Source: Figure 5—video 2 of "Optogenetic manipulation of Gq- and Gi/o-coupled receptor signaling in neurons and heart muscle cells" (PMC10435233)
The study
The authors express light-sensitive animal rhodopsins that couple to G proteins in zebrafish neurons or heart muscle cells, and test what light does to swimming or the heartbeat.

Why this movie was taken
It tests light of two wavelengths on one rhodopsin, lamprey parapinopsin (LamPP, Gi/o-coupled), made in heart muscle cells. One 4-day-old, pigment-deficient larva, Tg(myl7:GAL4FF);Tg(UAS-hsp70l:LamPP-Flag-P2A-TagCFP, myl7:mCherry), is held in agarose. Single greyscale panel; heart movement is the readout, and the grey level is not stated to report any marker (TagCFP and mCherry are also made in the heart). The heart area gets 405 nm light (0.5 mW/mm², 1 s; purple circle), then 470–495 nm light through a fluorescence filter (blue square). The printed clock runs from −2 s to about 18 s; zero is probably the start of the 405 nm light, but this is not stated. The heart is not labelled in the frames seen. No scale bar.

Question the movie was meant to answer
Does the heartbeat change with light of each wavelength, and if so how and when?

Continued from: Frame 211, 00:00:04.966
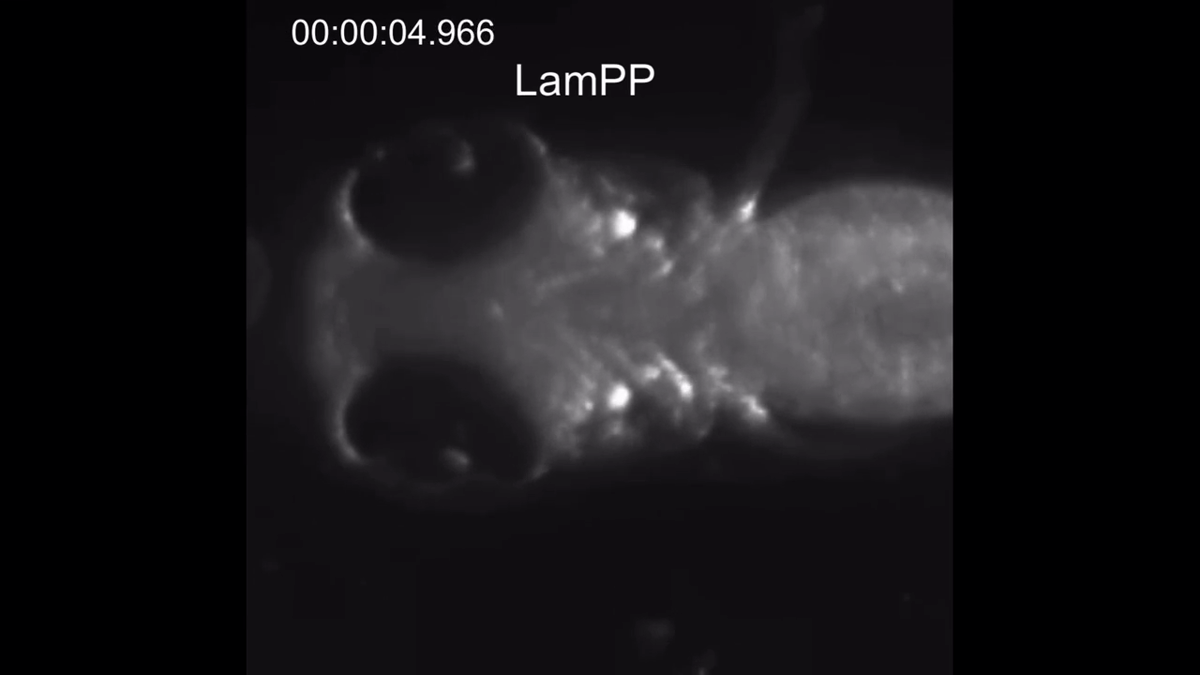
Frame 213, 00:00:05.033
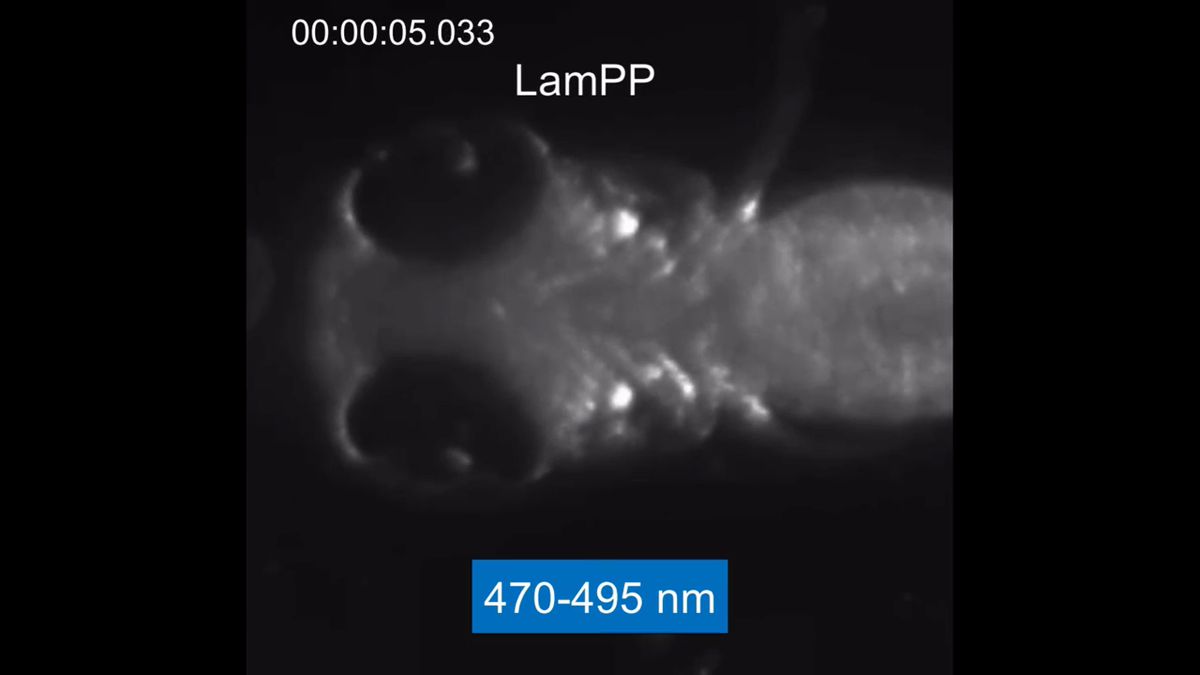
The 470–495 nm light has just come on, and LamPP in the cardiomyocytes is probably starting to switch back to its inactive form, but the heart shows no beat yet. The light marker appears between 4.966 and 5.033 s, about 4 s after the violet pulse ended. In other work, active LamPP absorbs best near 515 nm and the dark form in the ultraviolet, so this band should mainly drive the active receptor back.

The eyes, the bright spots behind them and the pectoral fin base move together very slightly toward the tail, without changing their arrangement. This is a shift of the larva or preparation, possibly from switching the light path, not a chamber contraction.

No beat is expected within 67 ms: Gi/o must still hydrolyse its GTP, Gβγ must release the GIRK channels, and the pacemaker cells must then depolarise to threshold. Beat-like motion returning over the next seconds would support reversal.

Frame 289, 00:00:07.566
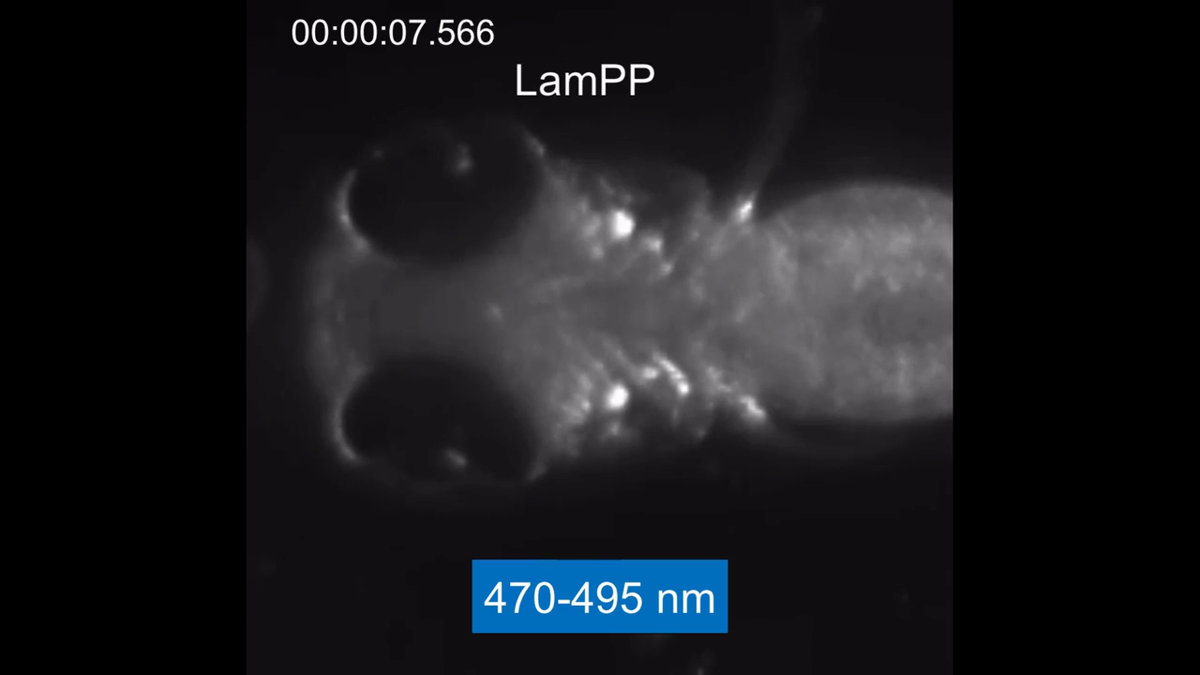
The heart starts beating again almost as soon as the 470–495 nm light comes on. The first contraction reaches its peak near 5.17 s, about 0.13 to 0.2 s after the light began, and about ten beats follow one another by 7.566 s. The first few are uneven, spaced roughly 0.2 to 0.33 s apart, and the rate then climbs to about 4.3 beats per second, close to its value before the violet light.

Such a prompt return fits photoreversal: the light drives LamPP to its inactive form, Gi/o shuts off, GIRK channels close, and pacemaker cells depolarise to threshold. The uneven first beats suggest that the K⁺ brake was still being released. A recovery that had to wait for cAMP would probably be slower.

Timing alone does not prove the cause, and the preparation also shifts slightly between about 4.9 and 5.3 s. Larger nudges during the arrest evoked no beat, however. In another LamPP larva of this study given only violet light, no steady rhythm returned within 18 s.

A patch at the front of the yolk brightens after the first beats, peaks near 5.8 s and is back at its arrested level by about 6.4 s. This may be blood surging through the venous inflow as pumping restarts, though a slight tilt could do the same.

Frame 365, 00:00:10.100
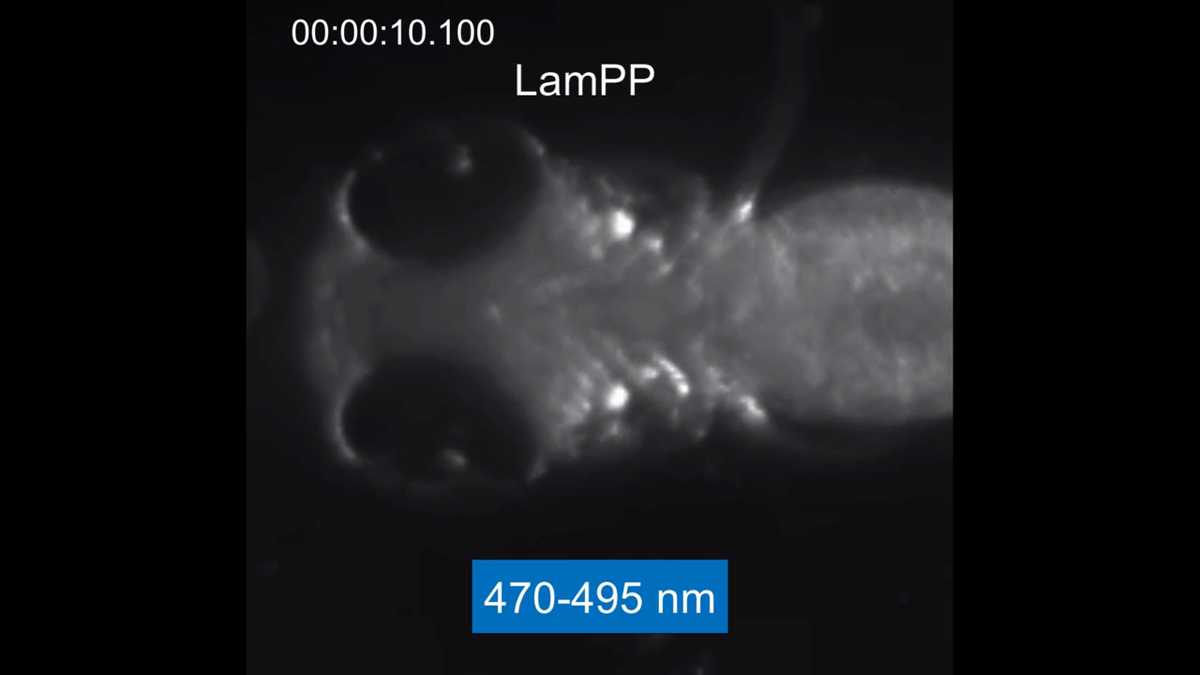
The heart beats steadily 5 s into the 470–495 nm light. On the midline between the pectoral fin bases, the anterior heart pulses about eleven times from 7.566 to 10.100 s, at 4.4 beats per second, with the tissue toward the yolk pulsing alongside it. The eyes, the bright spots behind them and the fin bases hold their positions, so this is cardiac motion rather than a body shift.

The intervals are now regular to within the sampling step, unlike the first beats after the light came on. This suggests that the pacemaker is no longer close to threshold failure and that Gi/o signalling has largely shut off. The size of each pulse is also similar to that before the violet light, so the working muscle, which carries LamPP too, appears to be contracting as before.

The 470–495 nm light is still on, so LamPP is being held toward its inactive form. The movie does not show whether the rhythm would hold in darkness.

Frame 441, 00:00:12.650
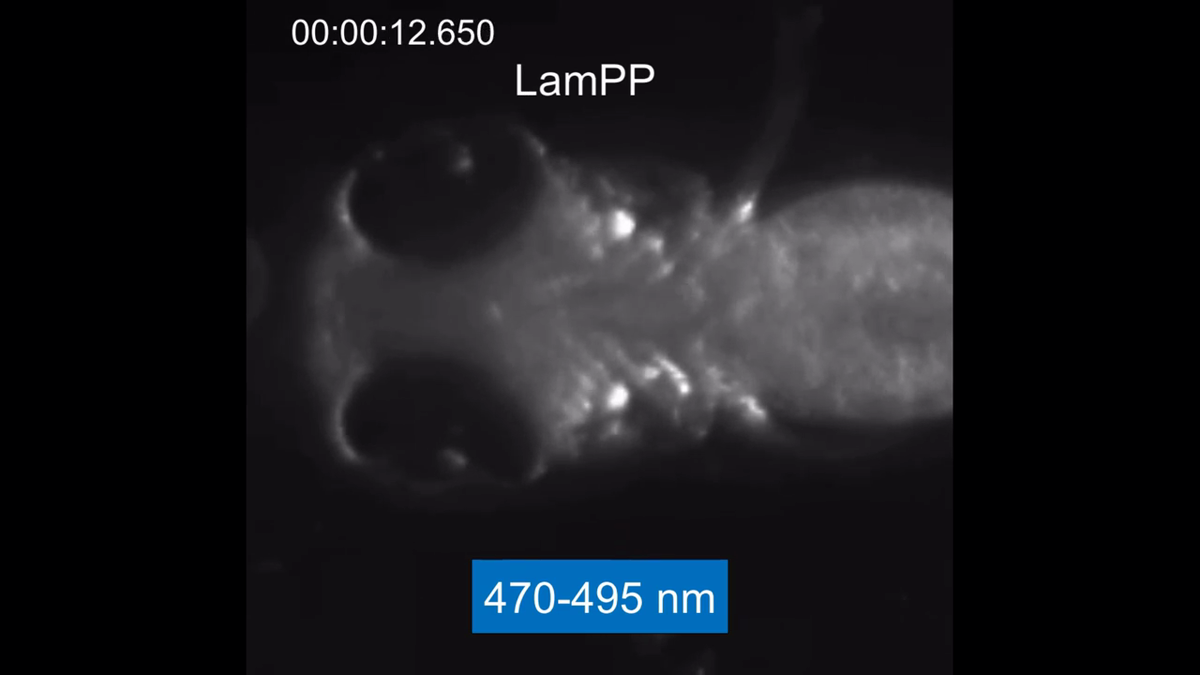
The heart keeps a regular rhythm 7.6 s into the 470–495 nm light, with about twelve beats from 10.100 to 12.650 s, or 4.4 per second. The midline tissue between the pectoral fin bases carries the pulse, while the row of spots behind the eye barely registers it.

The rate has settled at the upper end of the range seen before the violet pulse, with no sign of a relapse. LamPP has probably been returned largely to its inactive form, leaving pacemaker cells free to fire. If much active receptor remained, continued Gi/o drive on GIRK channels should slow the rhythm or drop beats, and neither is seen.

From about 12.5 s the eyes, spots and yolk shift together by a very small amount toward the tail. The larva or preparation moved slightly, and the heartbeat continued through it.

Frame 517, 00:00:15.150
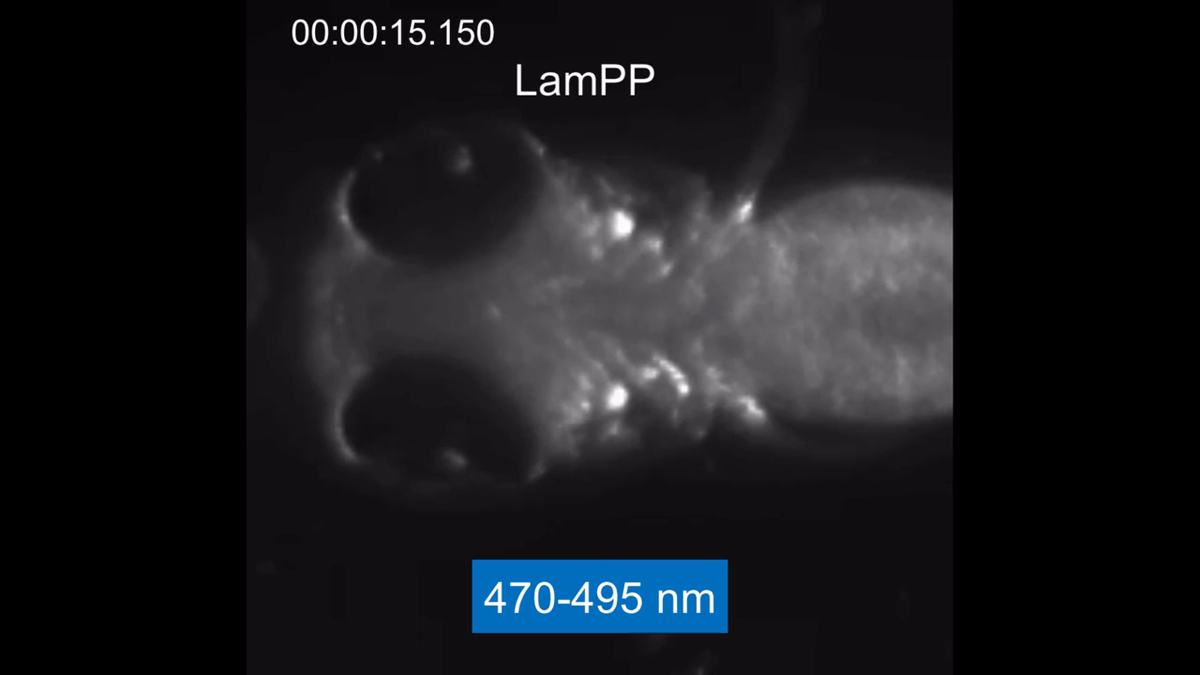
The heart goes on beating at about 4.4 per second, 10 s into the 470–495 nm light, and it does so while the larva itself moves. From about 12.7 to 13.6 s the eyes, the spots, the yolk and the fin base drift together toward the head by 1–2% of an eye length, and by 13.83 s they have returned. The midline pulse keeps its spacing throughout, so neither its presence nor its rate depends on this movement.

The drift may be a small body movement or another shift of the preparation. Either way it is separate from the heartbeat, which is faster and confined to the midline tissue between the fin bases.

An unchanged rate over this interval fits a pacemaker fully released from Gi/o inhibition, with LamPP held mostly in its inactive form and GIRK channels closed. It also suggests that the earlier arrest left no lasting slowing.

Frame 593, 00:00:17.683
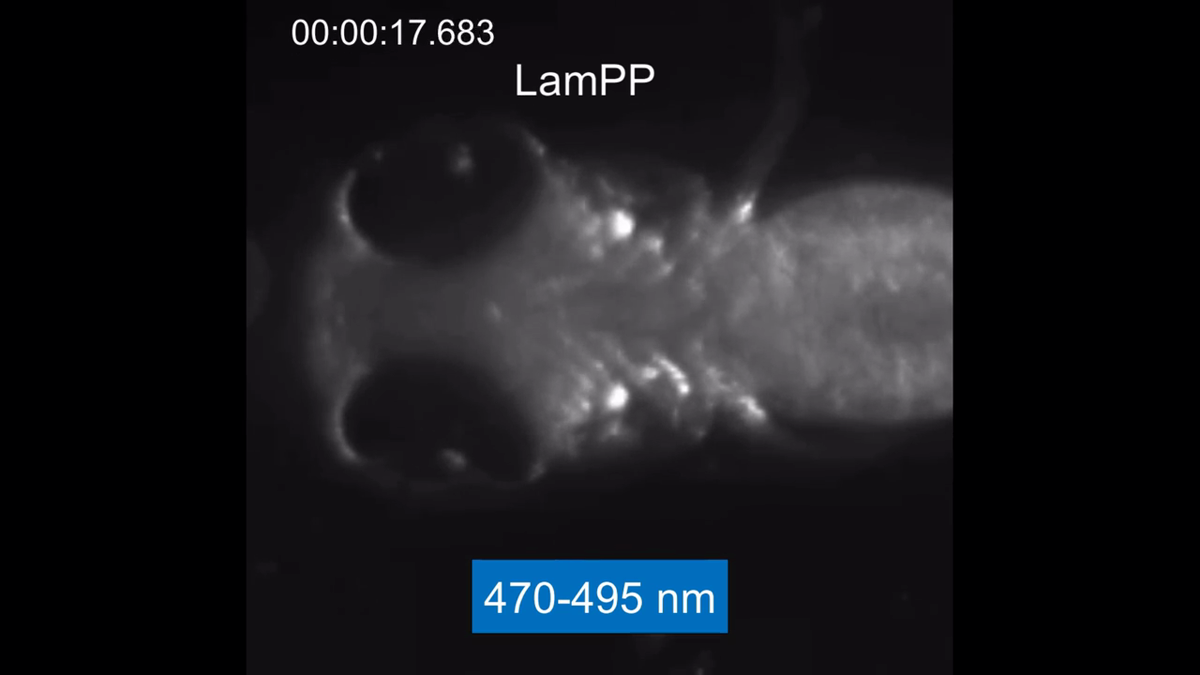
The heart still beats regularly after about 12.7 s of 470–495 nm light, at 4.4 per second from 15.150 to 17.683 s. The anterior heart and the tissue toward the yolk pulse as in the preceding seconds, while the eyes, the presumed otoliths, the spots and the fin bases stay in place.

The system has reached a steady state: the rate is no longer rising, and it matches or slightly exceeds that before the violet light. This is what LamPP held in its inactive form should give, with Gi/o off and the K⁺ brake released. It argues against substantial residual receptor activity, which would slow the pacemaker. It also means that blue light at this intensity does not visibly slow the heart, although it could in principle excite a little of the dark LamPP.

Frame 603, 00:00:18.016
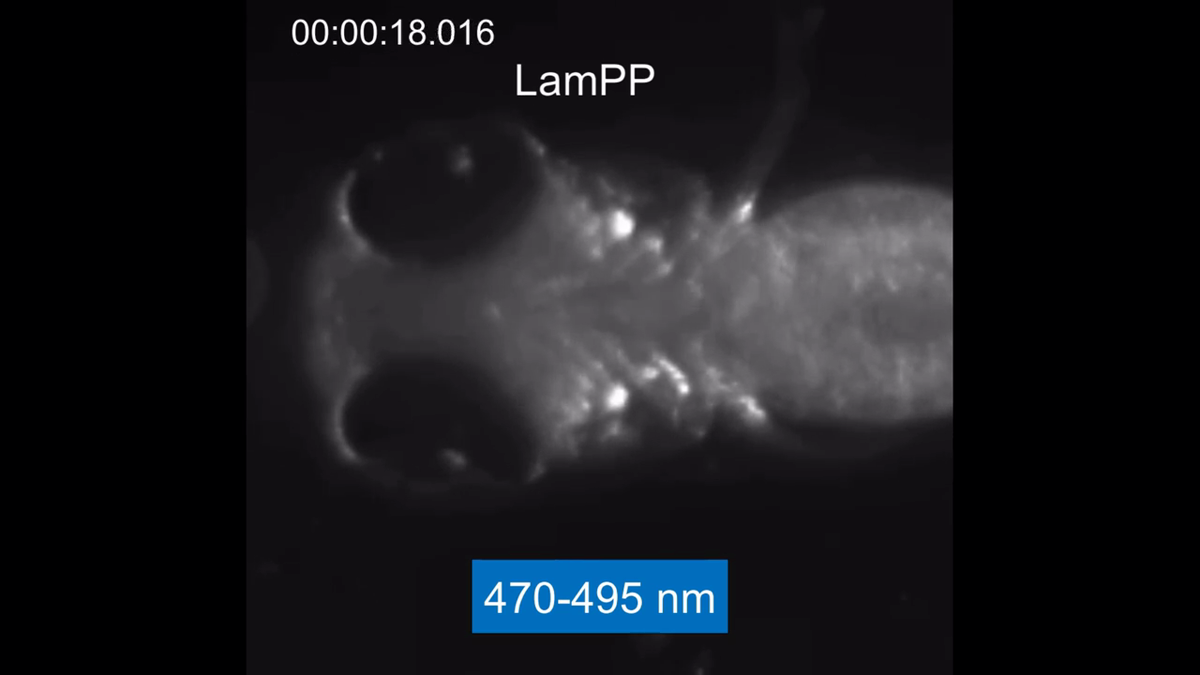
The heart is still beating when the movie ends, 13 s into the 470–495 nm light. Within this last third of a second the anterior heart passes through one beat, peaking near 17.83 s and relaxing by about 17.95 s, and the midline tissue beside it changes shape with the same timing. The eyes, presumed otoliths and row of spots hold still, so the movement is confined to the heart.

The spots' stillness is not a sign of incomplete recovery. Their large displacements before the violet pulse came from head or jaw movements, whereas the midline pulse has about the same size and rate as it had then.

The heart has therefore stopped with violet light, stayed stopped in darkness and resumed under 470–495 nm light. That is the behaviour expected of a bistable Gi/o-coupled receptor. GIRK channels remain the probable link to the pacemaker, but nothing in this movie reports them.

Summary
The larval heart sets its own rhythm through pacemaker cells at its venous inflow, which drive the atrium and then the ventricle. In this larva the heart muscle also makes LamPP. From other work, violet light switches LamPP to a stable form that activates Gi/o, which can open GIRK channels and lower cAMP, and longer wavelengths switch it off (PMC8097317, PMC13094114).

Before light, the heart pulsed on the midline, between the gill region and the yolk, a little over four times a second. Separate movements of spots behind the eyes, including a twitch at −1.17 s, were head or jaw movements. The last beat peaked at 0.03 s, just as the 405 nm light came on. None followed during the pulse or in the dark to 4.97 s, although the preparation was nudged more than once. After 470–495 nm light came on at about 5.0 s, beating resumed at 5.17 s, slightly unevenly, reached about 4.3 per second within 1–2 s, and held near 4.4 to the end at 18.02 s.

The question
Yes: the heartbeat changes with each wavelength, in opposite directions. Violet light arrested the heart within one beat interval (about 0.25 s), and the arrest outlasted the 1 s pulse by 4 s. Light of 470–495 nm was followed by the first beat about 0.13–0.2 s later, and the rate before violet light was regained. Another LamPP larva, given only violet light, also stopped at once but showed no steady rhythm through 18 s, apart from a few isolated contractions or twitches. That supports the second light, rather than time alone, as the cause of recovery here. Both delays are limited by the 67 ms between examined frames, and this is one trial in one larva. The movie does not report LamPP, Gi/o, GIRK channels or cAMP.

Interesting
1. Release was nearly as fast as arrest. With another Gi-coupled opsin in mouse cardiomyocytes, half recovery took about 0.8 s (PMC8721037). Perhaps only part of the K⁺ current had to decay before the pacemaker reached threshold. Voltage imaging at the inflow during both light steps would test this. The study's caption reports that BaCl₂ abolished LamPP arrest, which fits an inward-rectifier K⁺ current.

2. After the last beat, the anterior heart changed slowly between 0.3 and 0.75 s and then held still. I think a relaxed chamber filled passively, but which phase of the beat looks bright is not certain. Light-sheet imaging of labelled chamber walls would show whether the heart stops in diastole.

3. A patch at the front of the yolk brightened for about a second after beating resumed, then returned to its arrested level. It could be a surge of pooled venous blood; my confidence is low, because a slight tilt could do the same. Labelled red cells (gata1 reporter), imaged with light that does not drive LamPP, would test it.

